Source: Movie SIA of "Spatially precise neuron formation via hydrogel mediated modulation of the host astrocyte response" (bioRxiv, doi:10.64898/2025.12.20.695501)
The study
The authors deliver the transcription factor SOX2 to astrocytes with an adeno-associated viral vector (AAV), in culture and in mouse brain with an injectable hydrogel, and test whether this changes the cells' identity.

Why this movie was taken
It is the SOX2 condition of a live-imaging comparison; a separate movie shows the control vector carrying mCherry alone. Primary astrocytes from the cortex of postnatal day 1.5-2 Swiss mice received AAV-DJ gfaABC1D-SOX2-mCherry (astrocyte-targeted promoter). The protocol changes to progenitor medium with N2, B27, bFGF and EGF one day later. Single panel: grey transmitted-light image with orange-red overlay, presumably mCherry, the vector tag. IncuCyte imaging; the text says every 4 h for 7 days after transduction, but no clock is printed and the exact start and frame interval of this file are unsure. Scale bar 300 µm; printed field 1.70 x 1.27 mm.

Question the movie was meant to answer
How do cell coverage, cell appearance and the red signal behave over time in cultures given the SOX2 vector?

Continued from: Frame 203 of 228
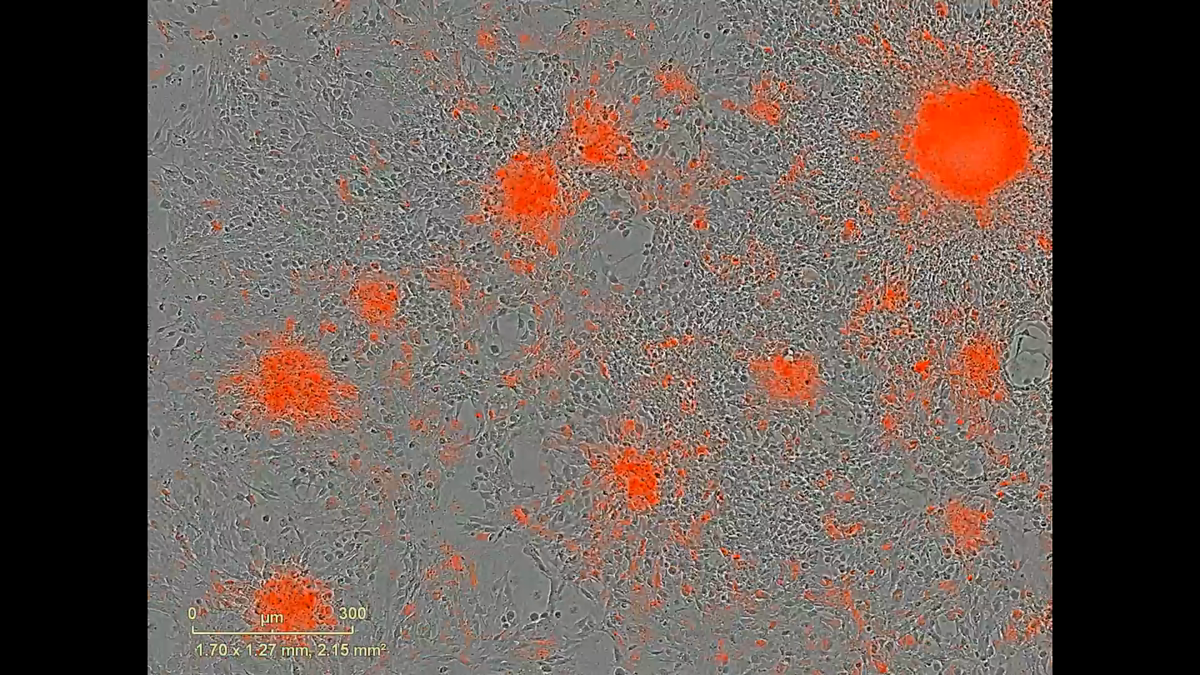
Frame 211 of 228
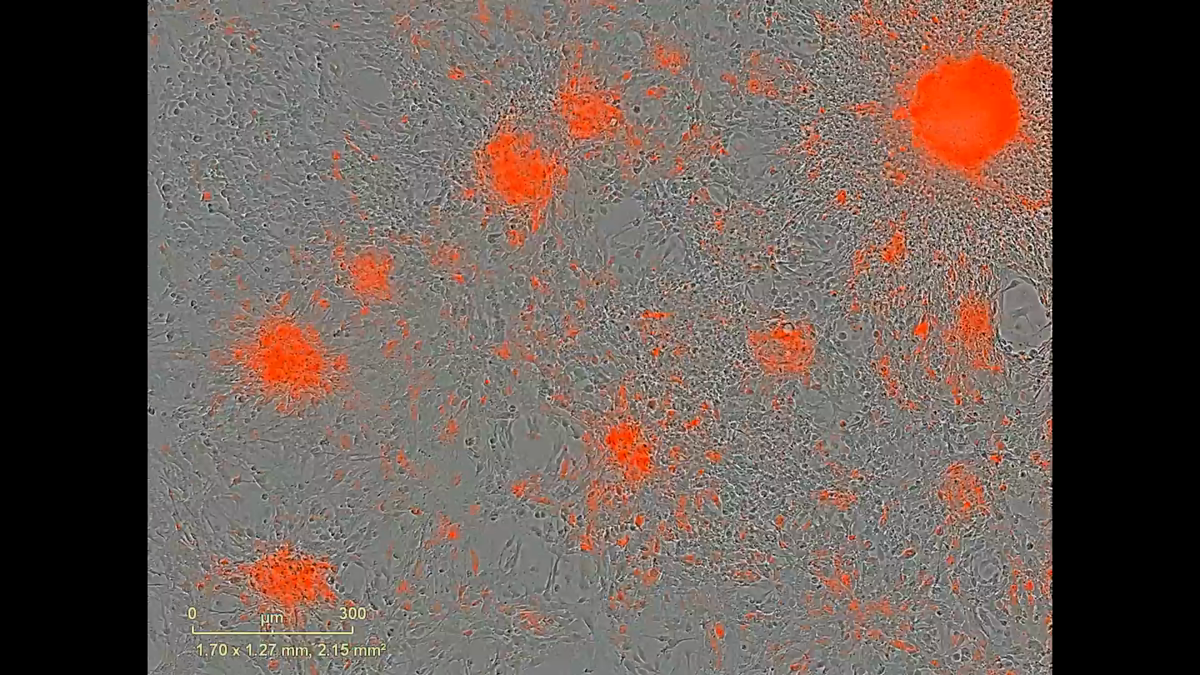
The cells around the largest cluster orient themselves to it more clearly while the mass stays cohesive. Over two image steps, small cells below it line up in more obvious rows pointing toward its rim. The labelled patch nearest the right edge narrows into an elongated, streaky band, probably guided by tension or by cells crawling along one another. The cluster's scallops smooth into a rounder edge, its lower tether broadens into a low wedge, and the detached left-hand clump stays separate. Its width falls to about 220 µm, continuing the slow narrowing, which makes compaction or cell loss more convincing.

The patch right of centre rounds up, with curved cells along its border, and its refractile material becomes a hollow, rounded body, perhaps a swollen or dying cell; no division is resolved. The bottom-left cluster spreads sideways.

Across the middle, cells look flatter and less densely packed, partly because focus is softer, so the earlier packing was not clear proliferation. The lobed area beside the streaky band enlarges to about 90 by 150 µm; several elongated cells or processes cross it and then mostly disappear, so some of its earlier folds may have been crawling cells. A stretching sheet, a blister or a clearing remains possible. mCherry shows no clear overall rise.

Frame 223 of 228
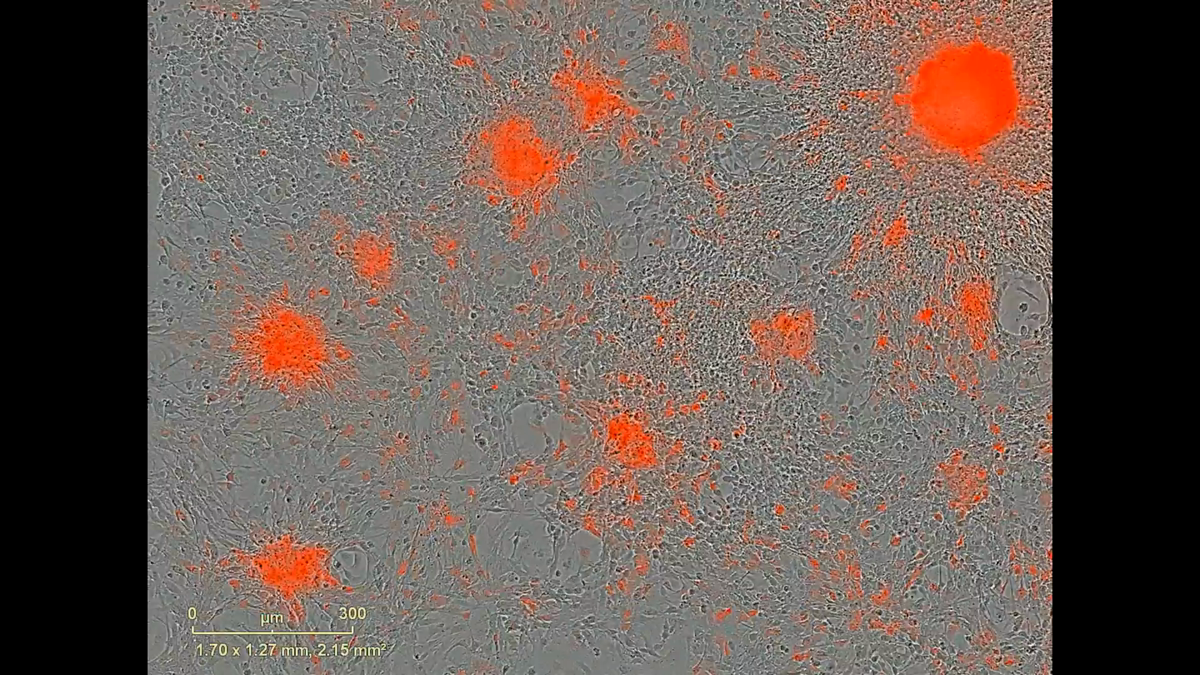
The largest cluster remains a cohesive mass at the centre of a strengthening halo of radially aligned cells, while smaller clusters again trade compaction for anchored spreading, all in a single image step. Its width, about 218 µm, is little changed in this step but extends a steady narrowing, so real compaction or loss of cells is now more likely than a focus effect. Rows of small cells point toward its rim from below and beside it more plainly than before, as expected if tension or mutual crawling guides them. The labelled clump on its left and a new projection from the rim nearly meet again.

The upper pair diverges: the right member becomes ragged with pointed, labelled extensions, while the left keeps a dense core within a loose labelled skirt. The bottom-left cluster loses some sideways spread and becomes angular, probably because rim cells contract while a few anchors hold.

The hollow body on the patch right of centre disappears apart from a faint trace. After several images in place with no daughters resolved, detachment of a dying cell fits better than division. Cells left of that patch look crowded again; reversible spreading or focus explains this more readily than proliferation. Smooth rounded areas sharpen near the central and bottom-left clusters, their nature still unresolved. mCherry shows no clear overall rise.

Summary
Astrocytes delivered SOX2-mCherry live here as cohesive clusters exchanging cells with a motile, adherent population that gradually covers the dish. Cell-cell adhesion and contractility probably round the clusters, while substrate traction flattens them and draws cells outward; in models tested on epithelial tissues, the balance of traction and contractility decides whether a sheet spreads or contracts (PMC8786814). The file holds 37 images for six frames each, the last for longer. At one image every 4 h, frame 73 is day 2, 124 about day 3.3, 172 about day 4.7 and 223 day 6 of the recording.

Early on (frames 1-37), scattered cells surround many clusters; the largest cluster absorbs its strands, and some small ones fuse. By frames 58-73, many small clusters have flattened, mCherry rises strongly, and flat streaky cells begin to fill the ground. From frame 88, labelled clusters loosen into cores with skirts, often reversibly, and from frame 115 a sheet of elongated cells spreads beyond the upper pair. The largest cluster widens from about 230 to 264 µm by frame 97, then narrows steadily to about 218 µm, a loss of nearly a third of its area. Proliferation, spreading and migration out of clusters could all contribute to the carpet.

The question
The movie answers this partly. Coverage rises progressively: clear ground falls from roughly a sixth of the unlabelled field in the first images to about a tenth by frame 85, about 5% by 133 and under 1% from 199, although sharper late images exaggerate the last step. Appearance shifts from many round clusters to fewer dense cores with radiating fringes among crowded small cells. mCherry in the clusters stays nearly flat until about frame 49, climbs steeply to frame 97, then levels, with saturation hiding later gains in the largest core. Between clusters the labelled area keeps growing, from about 3% at frame 103 to 6.5% near 187.

The control movie stays sparse, about two thirds clear ground throughout, and shows almost no mCherry above background. It starts with far fewer cells and smaller clusters, and without visible label it does not show that its cells were transduced, so plating density and transduction are confounded with SOX2. Growth-factor medium alone can restore progenitor markers such as nestin and SOX2 in postnatal astrocytes (PMC11049274). Neither shape nor mCherry establishes identity.

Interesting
First, small, rounded, mostly unlabelled cells crowd around the largest cluster (frames 145-223). They could be progenitors, microglia or weakly expressing cluster cells responding to local signals. The crowding is clear; its origin is not. EdU, lineage tracing and staining for GFAP, SOX2, OLIG2 and IBA1 would separate these.

Second, cells align radially around the largest cluster from about frame 193 and most strongly at the end, late in its long narrowing. Cluster contraction may tension its surroundings and guide cells; tumour spheroids contracting collagen realign its fibres (PMC7192581). Alignment and narrowing are measured, while compaction versus cell loss, and the cause, are guesses. Traction force microscopy, laser cutting of tethers and myosin inhibition would test it.

Third, smooth, rounded or lobed areas persist beside the right-hand patch and elsewhere (frames 103-223). Some contain nucleus-like bodies, favouring very flat cells. One starts as several chambers, becomes a single ring about 50 µm across and then vanishes (frames 109-187), as a fluid-filled vacuole or blister might. Elongated cells also cross the lobed area, so clearings remain possible. Confocal depth sections with membrane, actin and laminin labels would distinguish them.

